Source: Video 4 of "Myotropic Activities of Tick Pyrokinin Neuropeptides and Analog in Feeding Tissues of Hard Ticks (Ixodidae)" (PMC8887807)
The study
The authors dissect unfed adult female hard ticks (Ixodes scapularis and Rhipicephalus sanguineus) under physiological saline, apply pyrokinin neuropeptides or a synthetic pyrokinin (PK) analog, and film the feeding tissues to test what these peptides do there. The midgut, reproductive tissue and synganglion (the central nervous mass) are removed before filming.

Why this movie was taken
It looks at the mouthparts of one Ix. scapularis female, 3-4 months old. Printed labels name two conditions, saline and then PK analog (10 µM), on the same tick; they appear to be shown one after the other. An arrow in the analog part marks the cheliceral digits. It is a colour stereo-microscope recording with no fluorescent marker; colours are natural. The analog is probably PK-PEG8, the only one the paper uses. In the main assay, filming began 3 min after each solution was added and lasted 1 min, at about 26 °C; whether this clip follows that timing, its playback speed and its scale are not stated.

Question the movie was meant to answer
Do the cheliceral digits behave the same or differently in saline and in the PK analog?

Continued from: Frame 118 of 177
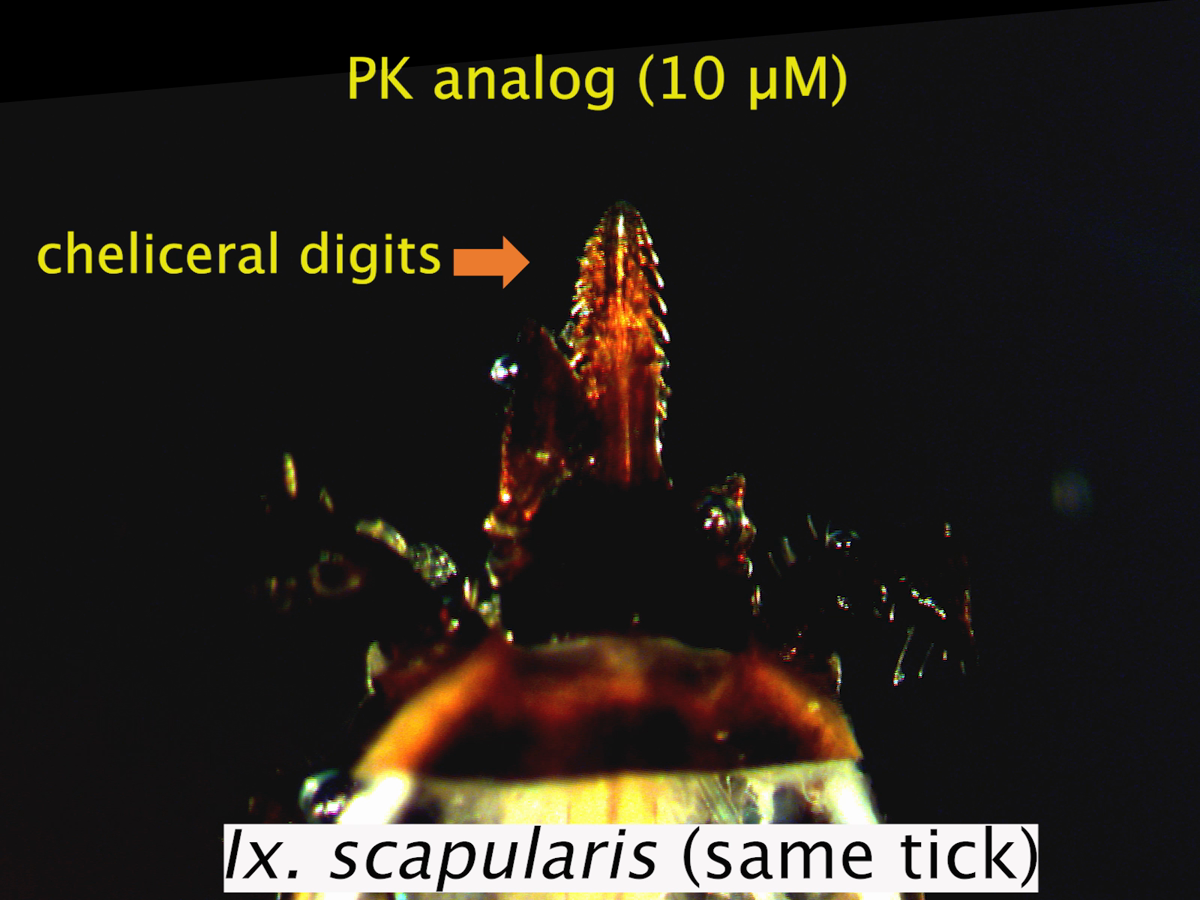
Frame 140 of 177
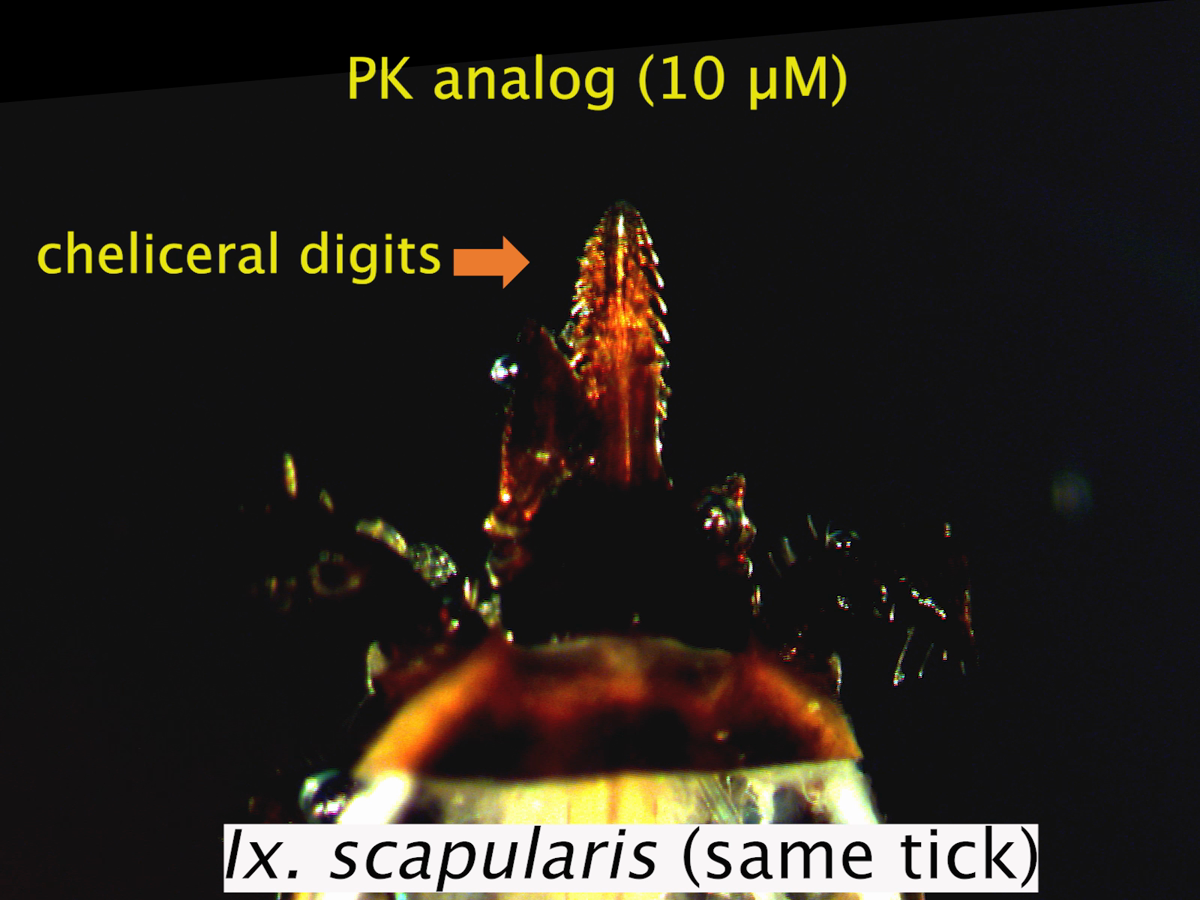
The rhythm of the one active digit continues, with four more outward strokes in this stretch. They are uneven: one is held out for about four frames, the next is weaker, and another lasts about three before the digit returns toward the midline. The muscle therefore does not give identical twitches; it sometimes holds its contraction and sometimes contracts less strongly.

The intervals vary too, so this is a repeated but loosely timed beat. Without the synganglion, no central pattern generator sets the pace, and irregular timing would fit spontaneous bursts in peripheral nerve endings or in the muscle. The return to the same inward position after each stroke shows that the muscle relaxes fully or is reset by an antagonist or the elastic joint, so the analog has not driven it into lasting contracture. The opposite digit, palp and leg bases do not move with the strokes, so there is no general contraction.

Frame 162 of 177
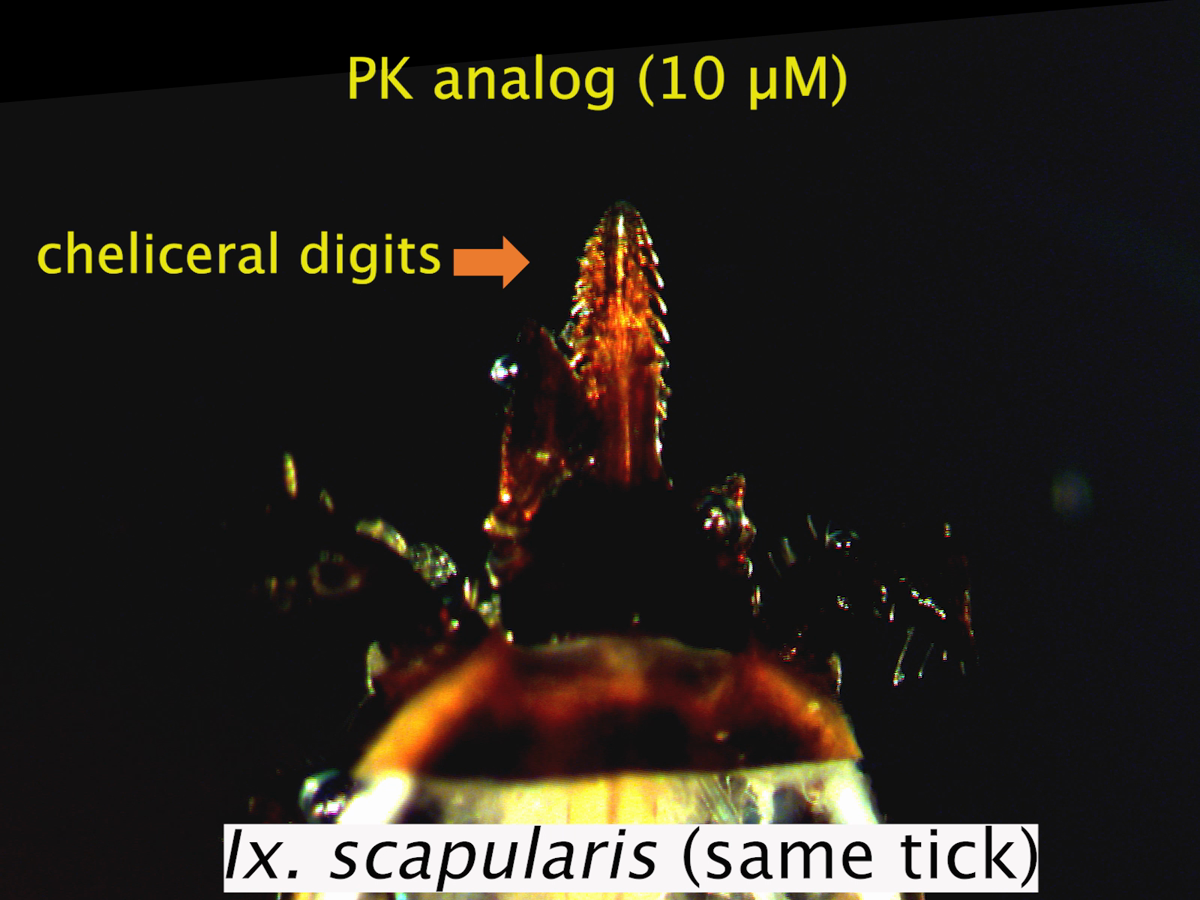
The active cheliceral digit makes another four outward strokes, so its response to the analog is sustained. The first two are each held for about three frames and the next two are brief; by the end of the stretch the digit is back beside the midline. Stroke size remains close to that of the earlier ones, which gives no sign that the muscle is tiring or that the receptors are losing sensitivity over this record.

The midline and the probable retractor muscles stay put, so the shaft is not being drawn back with each stroke. The opposite digit also remains still, as do the palp and leg bases. In a feeding tick both digits would be expected to work, so this one-sided beat may be a fragment of the cutting movement: the muscle's contraction without the central coordination that would normally pair the two sides. Unequal access of the analog, or injury on the quiet side, would look the same.

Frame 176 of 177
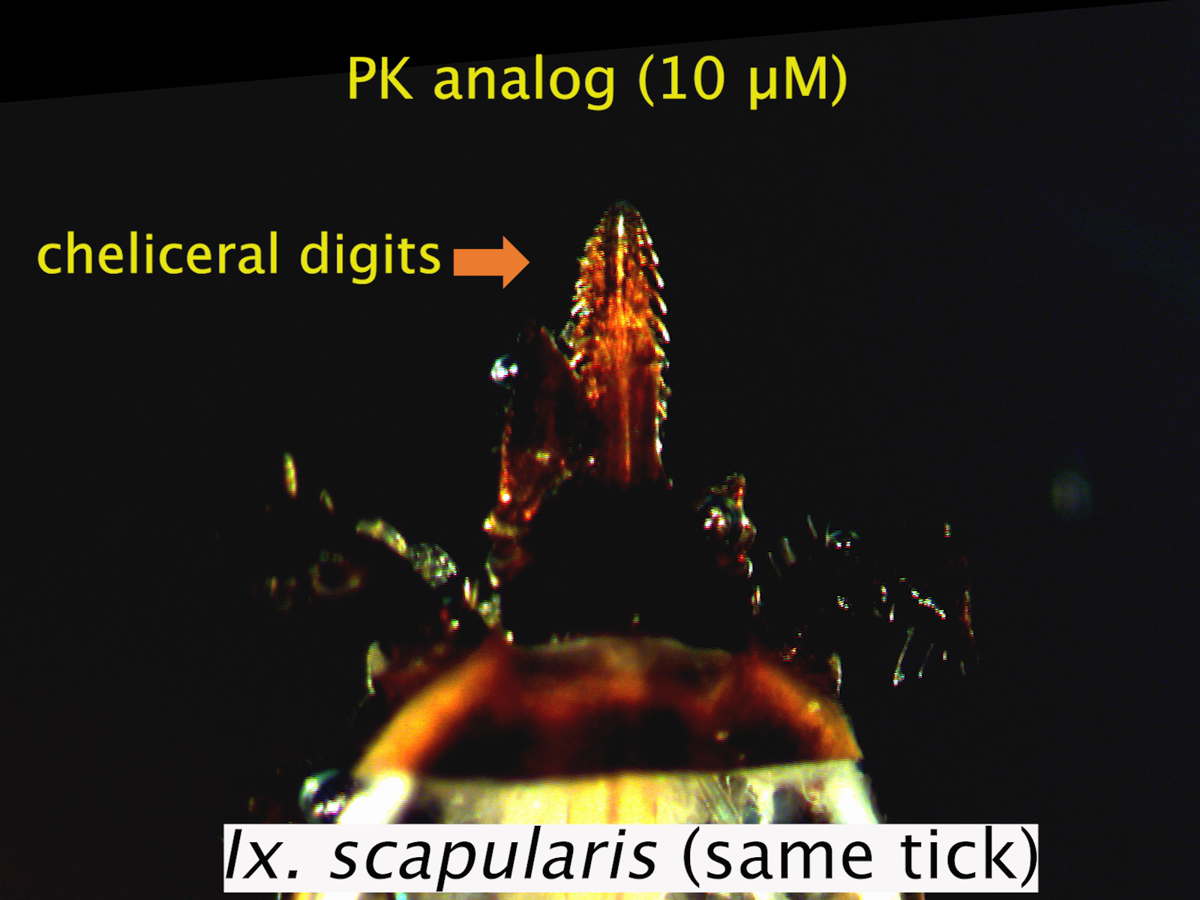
The digit is still beating as the analog record ends. It makes three more outward strokes and then rests near the midline in the closing frames. Over the whole analog record it has moved outward about 19 times, roughly once every five frames, with intervals that vary from three to seven. The opposite digit, midline, palp and leg bases never join in.

The digits therefore behave differently in the two solutions: none moves in saline, and one strokes repeatedly in the analog. This fits a myotropic action of the analog on peripheral digit muscle or its nerve endings, in keeping with reports that pyrokinins and an analog contract tick feeding tissues in vitro (PMC9272880). One tick, one exchange and no washout leave other causes open, such as a spontaneous rhythm that began during the unseen gap or a reaction to handling. Returning the tick to saline and adding an inactive analog would test whether the beat depends on receptor activation.

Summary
The feeding apparatus cuts with paired cheliceral digits that move sideways over the toothed hypostome, which anchors the tick in skin. That use of the digits comes from other tick work (PMC9272880). With the synganglion removed, any movement must be driven peripherally, by the muscle itself or by remaining nerve endings.

In saline (frames 1-53), both digits, the palp, the legs and the probable cheliceral retractor muscles stayed still while particles drifted past. A title card (frames 54-73) stated that filming resumed 3 min after the analog was added, so any onset is unseen. Only frame numbers give timing within the clips.

In 10 µM analog (frames 74-177), the digit on the side away from the intact palp flicked outward and back about 19 times, roughly every five frames (onset intervals 3-7). Each stroke was small, a few hundredths of the width of the mouthparts, stayed within the hypostome's toothed edge, and lasted from one to about four frames. The beat kept its pace and size to the end. The other digit, the midline, the palp and the leg bases did not move with it.

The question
The digits behave differently. No stroke occurs in 53 saline frames; at the pace seen in the analog, about ten would be expected. In the analog one digit strokes repeatedly, first at frame 79 and last at frame 173. The movement is confined to that digit, so drift, focus or flicker does not explain it. The result fits activation of digit muscle, directly or through nerve endings, by the pyrokinin analog. The movie does not prove that cause: it shows one tick, with no washout or inactive analog, and the gap hides what happened during the exchange. Strokes faster than the frame interval would be missed.

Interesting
1. Only one digit beats. The quiet side may have been damaged in dissection or poorly reached by the analog, or the two sides may be independent once the synganglion no longer coordinates them. I am confident of the one-sidedness, not of its cause. Filming both digits closely in several ticks, followed by high-potassium saline to test the quiet muscle, would separate these.

2. The beat is loosely timed: intervals vary, one stroke is held about four frames and two are only partial. A muscle or nerve-ending origin, without a central pattern generator, could produce this. Confidence in the irregularity is moderate, because some frames are repeats of the one before. High-speed filming with nerve conduction blocked would test whether the muscle itself makes the rhythm.

3. The response is local. The digit moves without matching movement of the midline, palp or leg bases, and the distance from the hypostome's tip to the cut cuticle differs by less than 2% between solutions. The analog therefore drove neither a visible lasting retraction of the mouthparts nor a general contraction. In unfed *I. scapularis* the receptor transcript is higher in the synganglion than in reproductive tissue (PMC9272880), so how much receptor the digit muscle carries is an open point. Receptor localisation in the cheliceral muscles would address it. Some legs lie differently after the gap, which could be handling or unseen movement.

